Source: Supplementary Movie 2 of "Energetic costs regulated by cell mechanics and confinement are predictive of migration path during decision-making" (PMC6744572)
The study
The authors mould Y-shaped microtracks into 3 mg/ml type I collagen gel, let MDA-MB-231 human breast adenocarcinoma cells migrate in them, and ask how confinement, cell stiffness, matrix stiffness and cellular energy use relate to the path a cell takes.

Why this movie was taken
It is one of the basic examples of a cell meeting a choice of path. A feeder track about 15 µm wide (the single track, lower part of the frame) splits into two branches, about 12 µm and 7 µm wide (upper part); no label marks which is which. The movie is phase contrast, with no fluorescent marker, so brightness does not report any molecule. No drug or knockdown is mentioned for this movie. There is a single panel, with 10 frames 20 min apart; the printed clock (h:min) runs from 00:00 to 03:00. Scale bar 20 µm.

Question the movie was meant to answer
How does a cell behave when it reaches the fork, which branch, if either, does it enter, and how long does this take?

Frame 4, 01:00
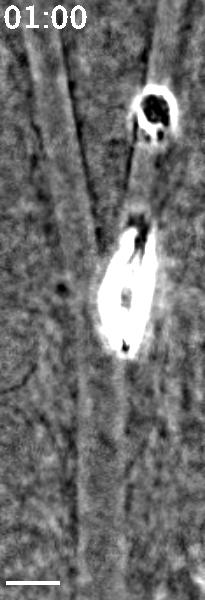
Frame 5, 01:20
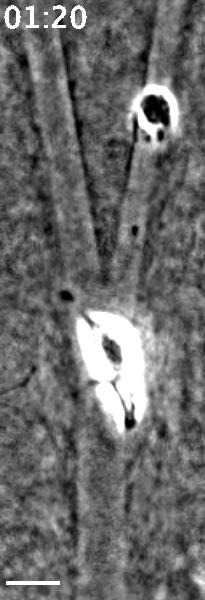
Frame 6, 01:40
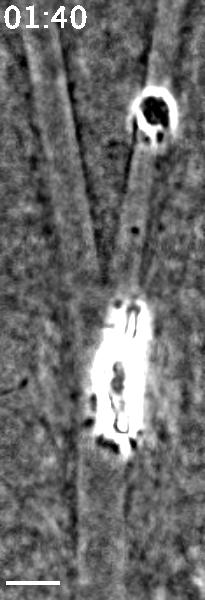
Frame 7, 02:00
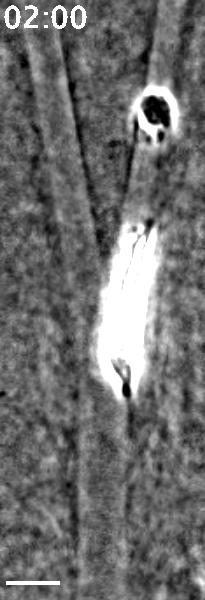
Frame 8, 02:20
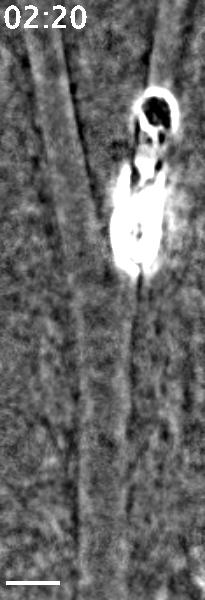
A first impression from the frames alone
The cell abandons an open branch, backs out, then returns to the same branch and enters it. Seen: at 01:00 the tip is about 25 µm past the wedge. By 01:20 both ends have moved back into the feeder, by 02:00 the front is back at a similar depth, and by 02:20 the body is at or inside the branch mouth. The wider branch is not retried. A failed attempt that is later repeated suggests that entry can fail and that the cell may keep a bias from the first try. Inference: the bias could come from deposited adhesive material, locally altered collagen, persistent internal polarity or an attractant from the rounded body. Chance is also possible, since there are only two branches and one cell.

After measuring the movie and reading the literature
Cell backs out of narrow path, then re-enters
One filmed cancer cell pushed its front about 20 µm into the narrower of two paths, moved back out and then entered that same path, which fits the repeated probing the authors report and cannot show a memory of the first try.

First, what is missing. The claim that a cell keeps a bias from its first try needs second choices after retreat in many cells. These files hold one retreat in one cell, so the claim cannot be tested here.

What is seen is a real retreat and return. The front was about 21 µm beyond the wedge at 01:00, 12 µm below it at 01:20 and 22 µm beyond it again at 02:00; rear and centroid went back by about 28 and 27 µm. The result holds at three thresholds, and the background is steady. But the first entry was by the front only: about 41% of the cell was past the wedge and its centroid was still outside.

The statement that the wider branch was not retried is doubtful. At 01:20 the cell tapers toward a spot beside that branch, and the authors' outline in Fig. 1b joins the two. My line profile does not find a continuous link, so a renewed probe is not proved either.

Dark spots remained at both sites the cell had touched. I first judged the narrow-branch speck no darker than gel texture. A before/after test showed otherwise: no background position darkened as much as either spot. They are associated with the cell's visit, but may be residue, a retraction fibre or debris. Since one was left on each side, they do not by themselves favour the narrow branch.

A narrow second choice is not unusual. The paper gives about 27% for two-wall cells and about 60% for cells touching only the narrow-side wall. The centroid lay right of the midline, but the outline at 01:20 spans both walls, so which rate applies is uncertain.

The retreat occurs in 1 of 2 filmed narrow entries and 0 of 2 wide ones. Movie 4's front and centroid never step back; Movie 3's centroid steps back once by about 4 µm.

The authors show these frames in Fig. 1b and describe increased probing with narrow passage. Figs 3, 5 and 6 plot final choice, passing time and energy, not retreats. Related work reports front competition at forks (PMC10150694), seesaw protrusions (PMC12757058), failed entries into narrow channels (PMC11338266) and footprint memory on lines (PMC8257581).

Conclusion: a real retreat by one cell, best described as the probing the paper already reports. Its cause, and any memory, are untested.

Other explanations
1. Chance at base rates for the second choice. For: 27-62% narrow depending on wall contact. Against: nothing in 1 cell. Compatible with the best explanation; about 0.5 that nothing more is needed.
2. Failed body or nuclear entry, then remodelling. For: centroid outside on the first try; cell longer on the second (67 against 50 µm at similar front depth); authors suggest probing and/or remodelling. Against: no nuclear label; collagen hidden by the halo; Movie 4 needed no retreat. About 0.3 as a contributor.
3. Competing left process or tether pulled the cell back. For: transient spot at left at 01:00-01:20, taper toward it, authors' outline. Against: no continuous dark link in my profile; spot not outlined at 01:00. About 0.2.
4. Deposited trail as memory. For: a transient speck left at the former tip position that survives the retreat and is gone after passage. Against: composition unknown; a similar spot was left on the wider side, so a trail alone would not favour the narrow branch; n = 1. About 0.08.
5. Attraction to the rounded body. For: it lies in the chosen branch and is met by 02:20. Against: it was there during the retreat too; untestable here. About 0.1.
6. Drift or splice artefact. Rejected; same frames in Fig. 1b.

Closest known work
Nearest: PMC6744572 (source; opened): same cell and frames, reported as probing with slow passage. Left as new: only that one probe involved a 27 µm whole-cell retreat followed by the same choice, in 1 cell, already visible in Fig. 1b.
PMC10150694 (opened, passages): neutrophil-like cells in symmetric bifurcations; competing fronts; 71% of optogenetically reversing cells first retracted the losing front to the apex. Differs: cell type, symmetric channels, forced reversal.
PMC12757058 (opened, passages): seesaw oscillations between competing protrusions at junctions in endothelial cells and macrophages. Differs: hexagonal networks, no narrow branch. It cites the single Y-junction study (Ron et al. 2024), which I did not open.
PMC11338266 (opened, passages): frequent unsuccessful nuclear translocations in the narrowest hydrogel channels. Differs: no fork.
PMC8257581 (opened, passages): long-lived cell footprints (fibronectin, laminin) guide later paths. Closest to the memory reading; differs: MDCK on patterned lines, tested on conditioned substrates.
Others seen only as search results.

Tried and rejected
Drift or splice (rejected). Threshold dependence (front stable within about 5 µm). Speck as gel texture: my first reading from a check, withdrawn after the before/after test. Continuous left process at 01:20: not found in my profile, though outlined by the authors. Retreat as a general feature of narrow entry: absent in Movie 4. Clean one-wall contact: not established, because the 01:20 outline spans both walls and the halo inflates it. Automatic outlining of Movie 1 fragments the cell in frame 4 and loses it after frame 6, and its wedge offsets use Movie 2's wedge row, so only the row order of its front was used.

